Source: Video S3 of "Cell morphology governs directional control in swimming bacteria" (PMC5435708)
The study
The authors treat a chemotactic strain of Escherichia coli (AW405) with cephalexin, an antibiotic that blocks division while cells keep growing, to obtain motile cells of different lengths. They film them in uniform medium without chemical gradients and track them automatically.

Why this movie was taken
It is an example of the tracking in the cephalexin-treated culture three hours after the start of the experiment (cell length 11.9 ± 7.5 µm, mean ± s.d.). Single panel, phase contrast, 10X objective, 33 °C, one focal plane in mid-chamber at least 150 µm from any wall; depth of field 12.4 µm. No fluorescent marker. Overlaid tracks are coloured by the algorithm: blue, cells not actively moving; red, runs of swimming cells; yellow, tumbles of swimming cells. Original recordings were made at 30 frames per second for 120 s; no clock is printed, and how the file's frames map to real time is unsure. Scale bar 20 µm.

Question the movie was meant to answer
How do cells of this length swim, and how does their direction of travel behave during runs and from one run to the next?

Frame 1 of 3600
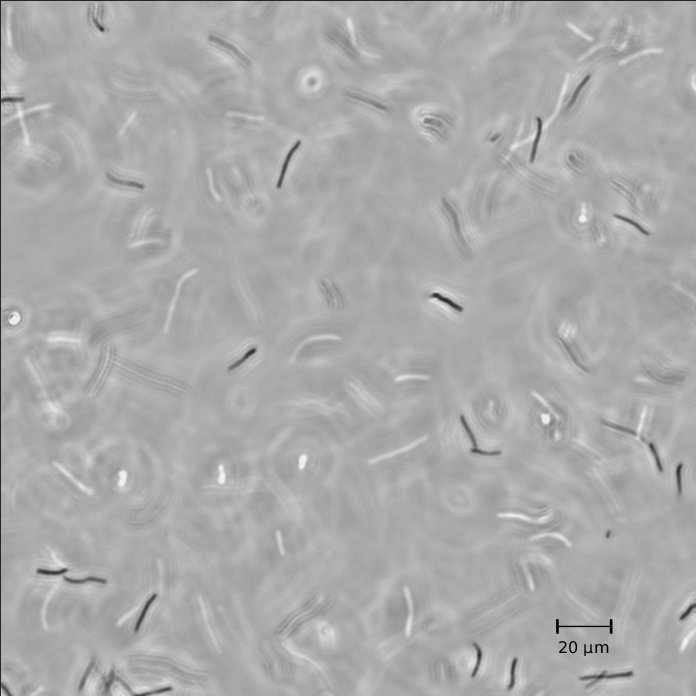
These are *E. coli* filaments: cephalexin blocks FtsI (PBP3), the transpeptidase that builds the division septum, while side-wall growth and chromosome replication continue. The sharply focused cells are mostly about 10 to 18 µm long, against roughly 2 to 3 µm for normal *E. coli*, yet keep a rod's narrow width, so they have elongated without dividing. Several are gently bent, and a few end-to-end or angled pairs could be touching cells or filaments kinked at an unfinished septum.

From other work, each cell carries several flagella along its sides, too thin to resolve here. When the motors turn counterclockwise, the filaments bundle and push a run; when CheY-P switches some to clockwise, the bundle loosens and the cell tumbles. A longer body has more motors spread over more length, and its rotational drag rises steeply, so Brownian motion and a brief tumble should both turn it less. With no gradient to bias switching, the movie probes how straight runs remain and how far tumbles reorient such cells.

At this moment the cells point in many directions, with no obvious common alignment, and lie at many depths; pale or ringed ones are out of focus, and compact bright spots are probably filaments seen nearly end-on. No tracks are drawn yet, so one frame cannot show who is swimming.

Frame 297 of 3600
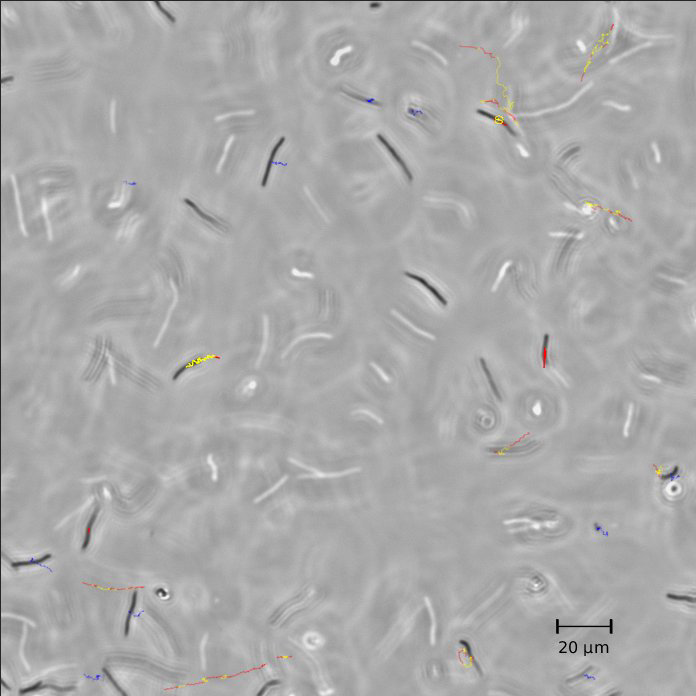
Some filaments are swimming, and the clearest swimmers keep nearly the same heading through tumbles. Near the lower edge, one cell covers roughly 40 µm and another, to its left, over 20 µm, along almost straight paths where runs alternate with short tumbles. Probably only some motors switch to clockwise, so the bundle is briefly disturbed but cannot swing so long a body far. The second path ends where the cell comes up against a resting filament and lies across it, so contact, not a tumble, stopped it.

Tumbles are not always harmless, though: one cell near the upper right turns sharply during a prolonged tumble segment before running again. It looks compact, so it is either short, with little rotational drag, or steeply tilted. Another, in the left half, creeps along a jagged path scored as tumbling, perhaps because its flagella never form a stable bundle.

Inactive filaments jitter and shift a few micrometres in a shared direction, suggesting slow flow, and rotate only slowly, consistent with high rotational drag.

The end-to-end pair at lower left was two separate cells, not a kinked filament: one swam away. Cells leaving focus shorten tracks, so these favour in-plane swimming.

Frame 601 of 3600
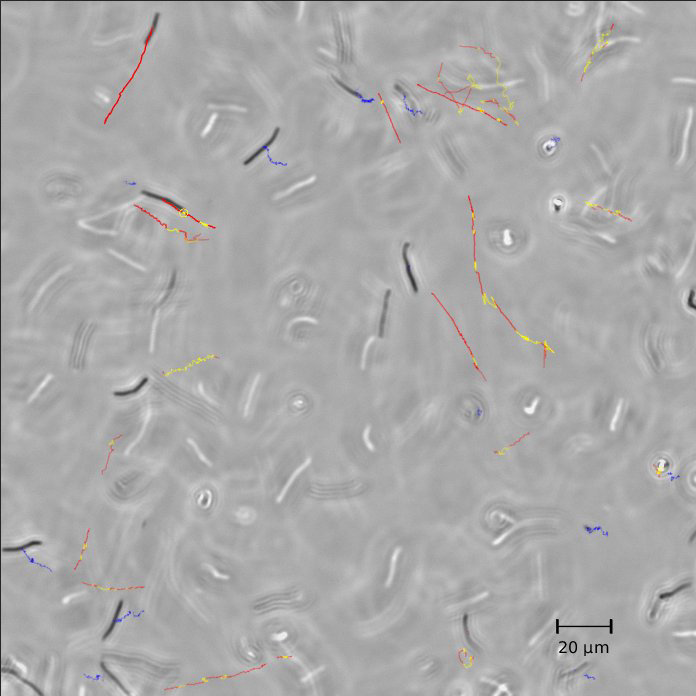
Long filaments do turn, but mostly when a tumble lasts. One swimmer in the right half shows both cases: two prolonged tumbles each bend its path, the first sharply, then brief ones interrupt its final run with almost no change of heading. In the first, its body swings by nearly 60° in little more than a second at the original frame rate, whereas resting filaments here turn only about 5° per second, so thermal motion cannot explain it. Probably a short disturbance of the bundle cannot rotate so long a body far, whereas sustained or repeated clockwise switching can. Near the top left, another filament runs nearly 40 µm with no scored tumble, its path curving only gently.

Near the upper centre, by contrast, a cell makes several sharp turns, including a near-reversal; its length is hard to judge.

A straight run near the centre ends where the swimmer meets a resting filament. The two lie side by side, cross and then separate, so the track's end reflects contact, not a tumble.

Inactive filaments keep drifting in the same direction. One in the upper left half has now rotated about 20°, probably by Brownian rotation.

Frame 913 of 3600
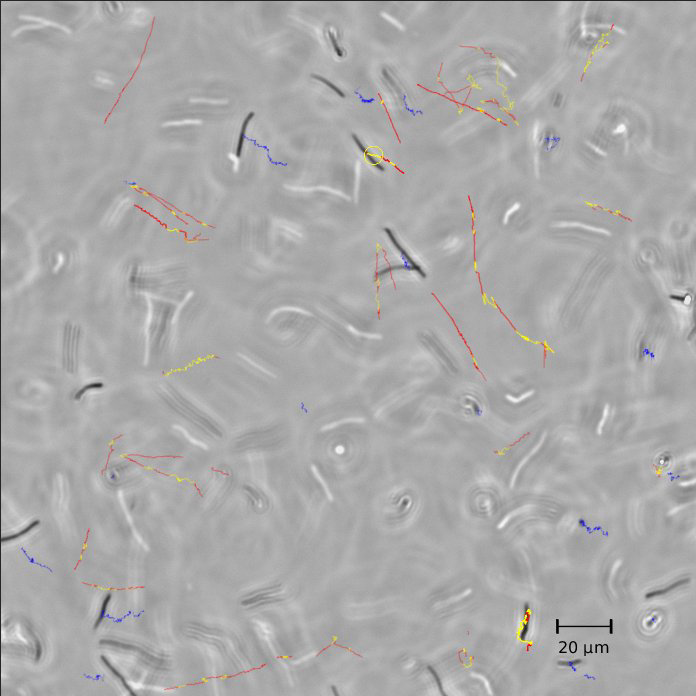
Several filaments now reverse, changing their direction of travel far more than the tilt of their bodies. The swimmer at upper left reaches the end of its run, is scored as tumbling briefly, then returns almost along its own path; its body keeps within about 10° of the same axis all through the turnaround. That rules out a U-turn in the focal plane. A filament near the centre climbs about 27 µm and comes back down, and one at lower left retreats at some 25° to its incoming line, its body having swung by a similar small angle.

Probably the bundle comes apart and re-forms pushing from the opposite pole, so flagella along both sides can reverse thrust without rotating a long, high-drag body. In swarming E. coli, labelled flagella have been seen to re-bundle on the other side while the body axis stays almost unchanged [PMC7326100], but flagella are not visible here.

A large change of travel therefore does not need a prolonged tumble. At lower right, another filament shuttles within a short distance, mostly along its axis, probably without sustaining one bundle. Inactive cells still drift and slowly rotate.

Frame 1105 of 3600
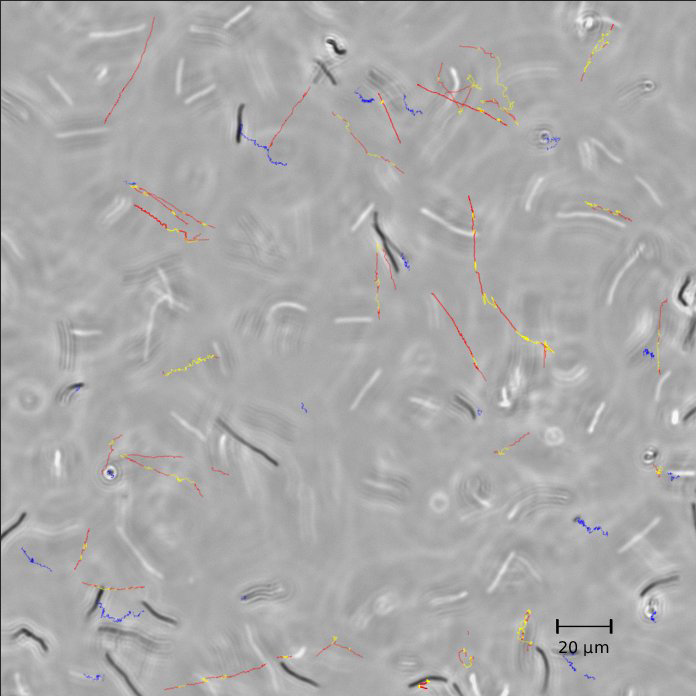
Straight, persistent swimming predominates here, and brief disturbances again barely redirect travel. The filament just left of the upper centre passes through several scored tumbles, changes heading by only about 15 to 20°, and continues along its body axis. A cell between there and the left side runs about 26 µm without a tumble; its track ends at another filament, so contact or loss of focus may have cut it short.

At the right edge, a filament turns early, then travels about 27 µm nearly straight, although much of the lower path is scored as tumbling. Probably some motors switched while others kept enough thrust to push it onward, but it was also leaving focus, which could affect the scoring.

Left of centre, an untracked filament nearly 30 µm long appears to glide slowly along its axis into focus, against the drift of inactive cells. This suggests active propulsion, with slow rotation expected for so long a body.

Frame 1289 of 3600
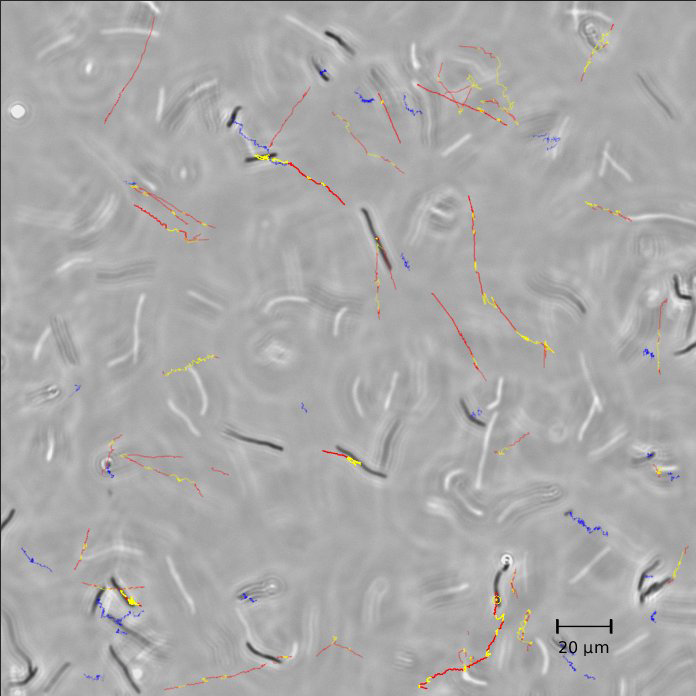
Two filaments show how a heading persists and how it can finally be lost. One appears to leave the resting filament it had been crossing near the centre and swims over 30 µm toward the upper left, passing brief tumbles with little turning. It then slows into a prolonged tumble, and its body rotates by roughly 40° and looks shorter, so it is probably also tilting out of plane. Sustained disturbance of the bundle probably supplied the turning force, although an out-of-focus filament passes close by during the last part of the turn.

Near the lower edge, a bent filament covers almost 50 µm but turns from rightward to upward in modest steps, several near brief tumbles. Small deflections thus add up, and its curved body may bias the path. It ends with its tip at a compact, steeply tilted neighbour.

At the right edge, a swimmer scored mostly as tumbling reaches a resting filament and swings as it arrives, so contact may have ended that track.

The long filament left of centre barely advanced and rotated about 20°, so its propulsion seems to have paused.

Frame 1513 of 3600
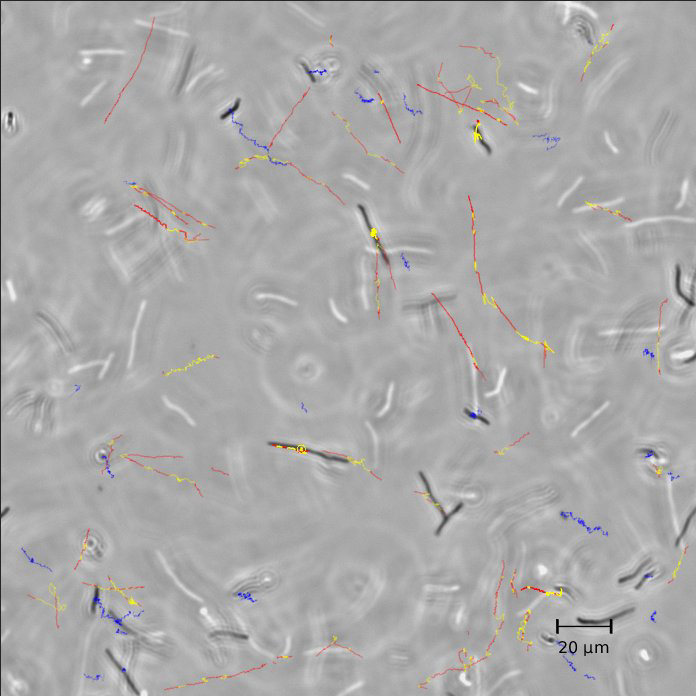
Even the longest filament in focus can swim. The roughly 30 µm filament left of centre advances about 20 µm along its own axis, against the drift of inactive cells, and is now tracked with short runs and tumbles but almost no change of heading. Its propulsion is probably intermittent, its many flagella pushing together only part of the time.

The filament just ahead of it swims about 30 µm toward the lower right, also along its axis, then meets another filament. Its advance stops and its body swings by about 25°, so here contact, not a tumble, probably turned it.

The bent swimmer near the lower edge hooks against the compact neighbour it had reached, then backs down its incoming path, so it may have been escaping an obstruction. What is probably the same cell then looks foreshortened and swings by at least 50° in under half a second at the original frame rate, beside an out-of-focus filament, to lie nearly crosswise. It then runs about 15 µm at a right angle to its old course. Reversal and true body rotation can thus follow one another, with tilting or contact perhaps helping the turn.

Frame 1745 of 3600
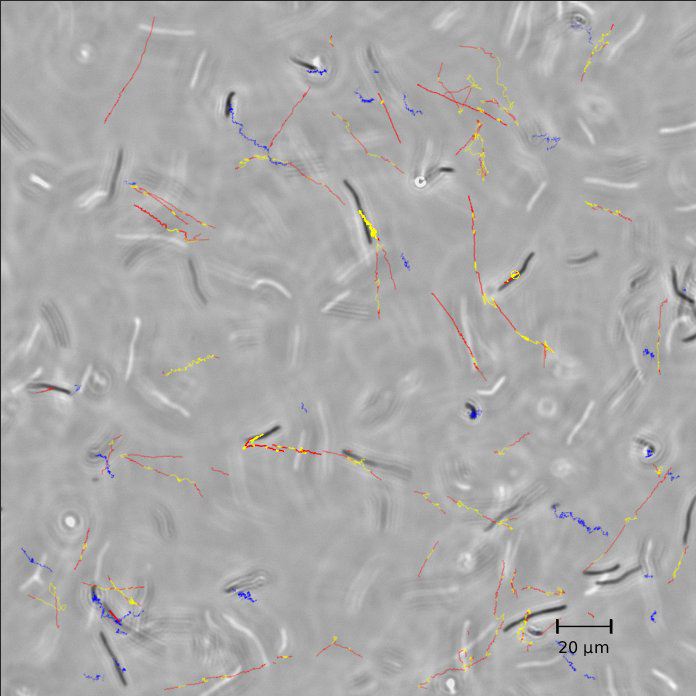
Swimming filaments still hold their course well, but neighbours deflect them and can mislead us about body length. The 30 µm filament left of centre swims on toward the right by roughly 15 µm. A second, shorter filament comes into focus from alongside it and slides out the opposite way, so the two briefly form one line some 45 µm long before they part. The long one is still about 30 µm afterwards, so it is a single cell and its swimming stands. The shorter one swam leftward, was scored as tumbling, and now heads back up to the right with its body tilted by roughly 40°, so reversal and body rotation were combined here.

At lower right, another filament ran about 45 µm almost straight through a brief tumble, probably because the disturbance was too short to rotate it far. Its track ends at a resting filament, and it now appears to lie beside it, reoriented by contact.

The pair below centre separated along different courses. Near the upper right, a mostly tumbling filament shuttled about 20 µm along its axis before running toward the lower left, probably with unstable bundling.

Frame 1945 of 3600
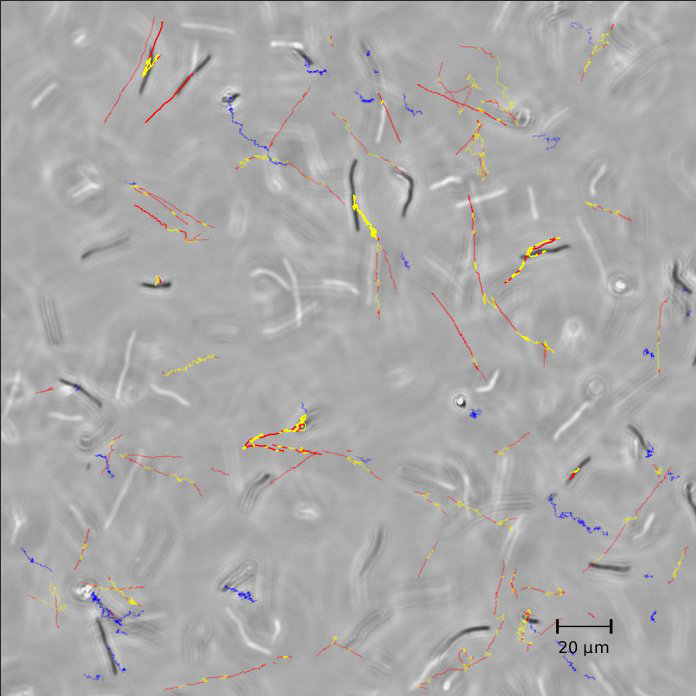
Filaments mostly stay on course along their own axis, probably because long bodies are hard to turn, but slow bending and reversals still reshape their paths. At upper left, one swimmer covers about 25 µm along its axis with no scored tumble; its neighbour runs about 20 µm into the field, then shuttles back and forth along its axis during a tumble, probably because its bundle keeps losing and regaining its pushing direction.

Right of centre, a filament combines both kinds of change: its body turns by roughly 35° through repeated tumbles as it advances, then it backs up along the new axis. In the left half, a newly tracked filament that measured about 18 µm shortens to about 12 µm, bends and turns through some 40° within a brief interval. It is evidently tipping out of the focal plane, which makes the turn look faster than a rotation in the plane.

Near the scale bar, an untracked, curved filament at least 24 µm long glides nearly 30 µm toward the lower left, across the drift. Its curve flips repeatedly from one side to the other as a unit, as a single bent cell rolling about its axis would look, so very long cells can swim actively.

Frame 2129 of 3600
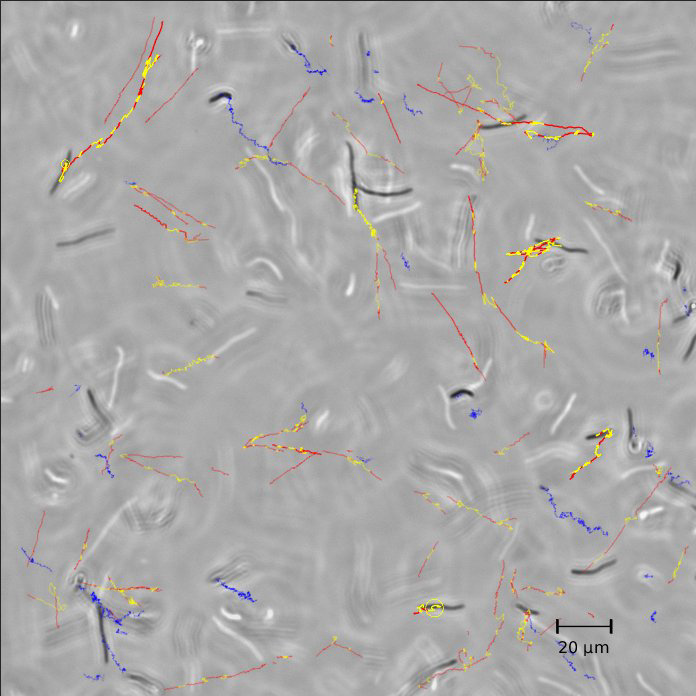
The filaments are mostly holding their axis while their direction of thrust changes. Near the upper right, a swimmer covers about 25 µm outward, then retreats roughly 30 µm close to the same path, its body tilting by only about 20°. Right of centre, the filament that had backed up keeps shuttling along its axis and finally moves out the other way. Both fit a bundle that re-forms pushing from the opposite pole.

Slow turning also accumulates: the upper-left swimmer curves over about 50 µm through several tumbles, then stalls while its body swings steeper, probably as propulsion fails during a longer tumble.

The cell in the left half tips back into the focal plane and travels about 40 µm against the drift. Only the first 15 to 20 µm are tracked, nearly all scored as tumbling, so its flagella probably already gave net thrust; the rest of its advance is untracked and cannot be classed as run or tumble.

Above centre, a flexed filament swings across the tumbling one and straightens, so contact probably ended that track.

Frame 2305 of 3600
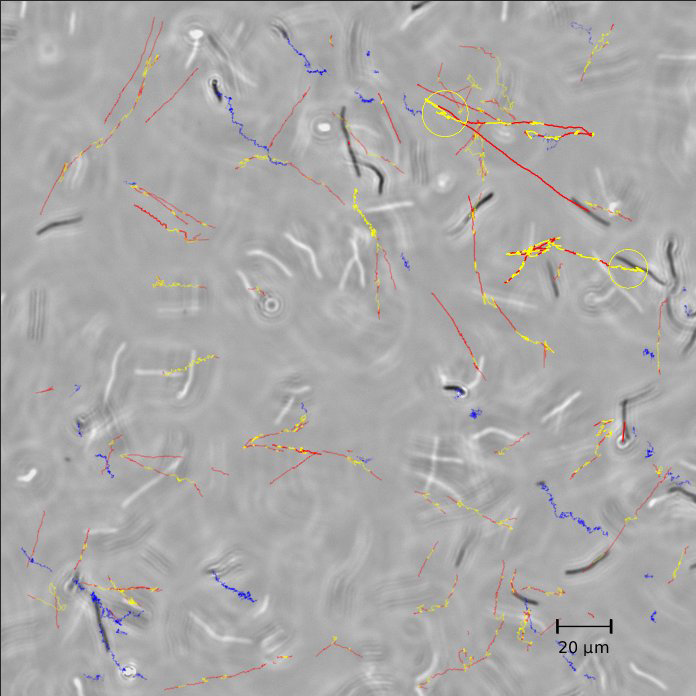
The long filaments can reverse almost along their axis, yet sustained tumbling can still rotate them. Near the upper right, the swimmer travels leftward, tilts by about 30° through several tumbles, then reverses and runs roughly 70 µm nearly straight with no scored tumble. Its body stays aligned with the new path, so the bundle probably re-formed pushing from the opposite pole and then stayed intact.

Near the lower edge, a filament instead turns from nearly horizontal to steeply upward while scored mostly as tumbling. Uneven thrust from partly separated flagella probably supplied the torque, although it was also leaving focus.

The upper-left filament recovers from its stall and runs about 20 µm along its steeper axis, so the rotation became its new course. Right of centre, the shuttling filament advances over 30 µm despite scored tumbles, probably retaining net thrust, and reaches a neighbour.

Above centre, the flexed filament swings alongside its partner and hooks, perhaps held by contact or tangled flagella.

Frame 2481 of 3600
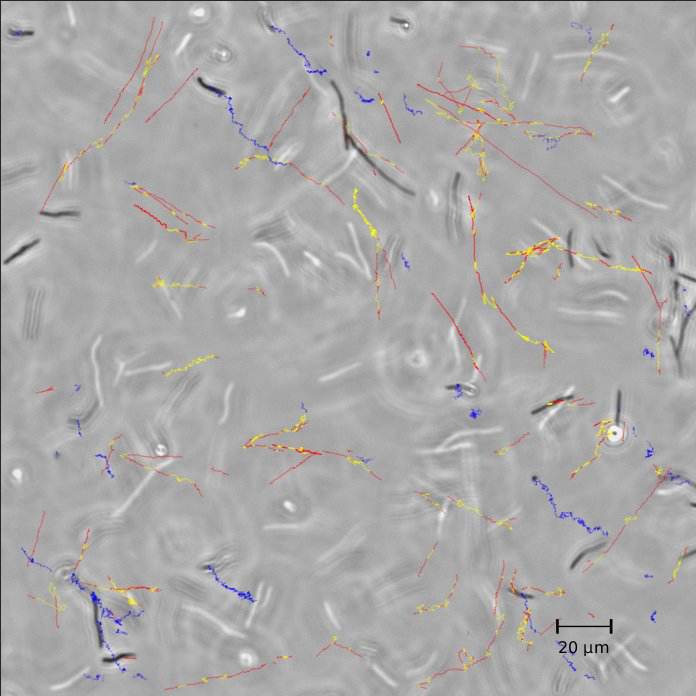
Neighbours are repeatedly ending or redirecting runs, while free filaments still swim along their long axis. Near the right edge, the long runner comes alongside the shuttling filament and hesitates. As its tip reaches the neighbour's end, its body swings from about 40° to over 60° from horizontal within half a second at the original frame rate, and it runs roughly 20 µm straight past that end, with no scored tumble, into a cluster of crossing filaments where its track ends. Resting filaments turn far more slowly than this, so the push came from contact, its flagella or both; the place of the turn favours contact.

Above centre, the hooked filament straightens, parts from its partner, then moves back along its axis until it touches it again. My suggestion of tangling therefore holds only briefly, if at all.

At lower right, a filament slides past the upright one, backs up a few micrometres around a short tumble, then continues leftward with its body tilted by only about 20 to 25°. Probably its bundle briefly changed pushing direction.

The inactive filament at upper left lengthens as it rotates into the focal plane, still drifting.

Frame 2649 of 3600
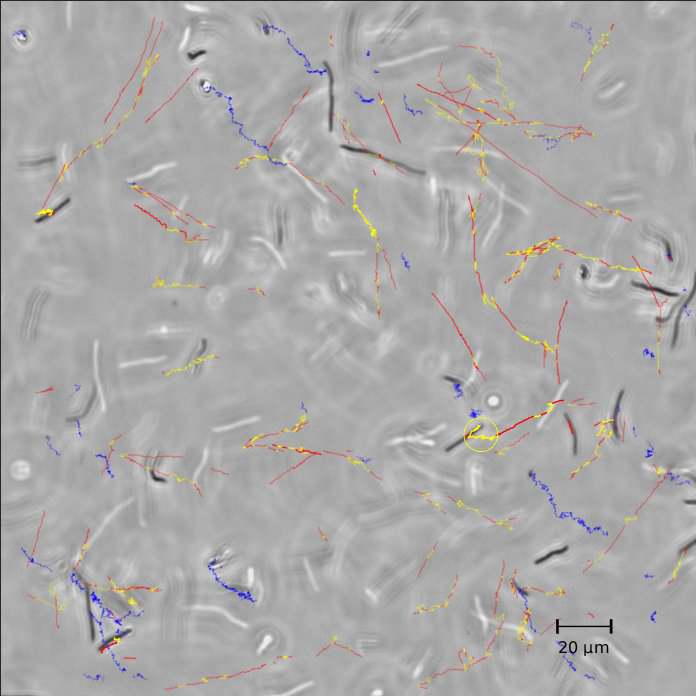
Free filaments still run straight, while slow tumbles turn their bodies. Right of centre, one swims about 30 µm toward the lower left along its axis with little turning, then stalls in a prolonged tumble as its body tilts by roughly 25°. Probably the separated flagella stop pushing together but still exert torque. At upper left, a filament that had only been lying there is now scored as tumbling and rotates by about 30°, shuttling only a few micrometres; another filament passes close by early on, so contact or Brownian motion may share in this turn.

Another filament, farther right, runs about 30 µm downward, holding its heading through two very brief tumbles. Its track breaks near an out-of-focus filament, but it apparently continues on a course tilted by some 20°, so contact may have deflected it.

Above centre, the flexed filament parts from its partner and bows first one way, then the other, with little advance. A curved body rolling about its axis would look like this, as would uneven flagellar forces.

At upper left, two inactive cells tip nearly end-on, as slow Brownian rotation could produce.

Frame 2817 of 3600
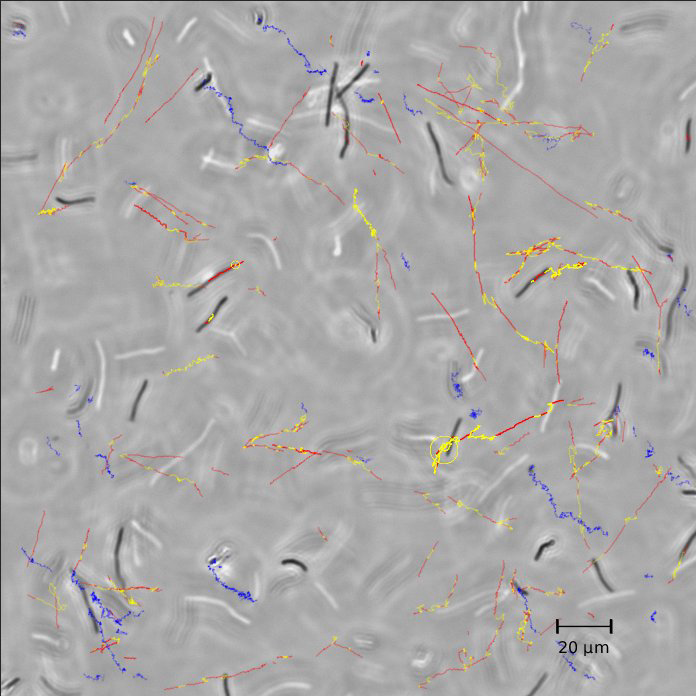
Sustained tumbling now turns the filaments strongly, and some then swim or back up along the axis they have acquired. The tracked swimmer just right of centre, still scored as tumbling, steepens by roughly 40° while creeping downward, then retreats along its new axis. Its flagella probably supply uneven torque before their net thrust changes sign.

Left of centre, a filament rotates by about 45° as it comes into focus, then runs roughly 15 µm toward the lower left with only one very brief scored tumble, so its bundle probably stayed mostly intact. Right of centre, what is probably the cell seen nearly end-on tips into the focal plane and travels nearly 20 µm leftward while turning, despite being scored mostly as tumbling.

By contrast, the filament farther right continues downward for about 45 µm more, through several tumbles and a short back-up, with only about 15° of body tilt.

Above centre, the flexed filament swings to nearly upright, bowing repeatedly, and meets its partner and a third filament; contact may have contributed to this turn.

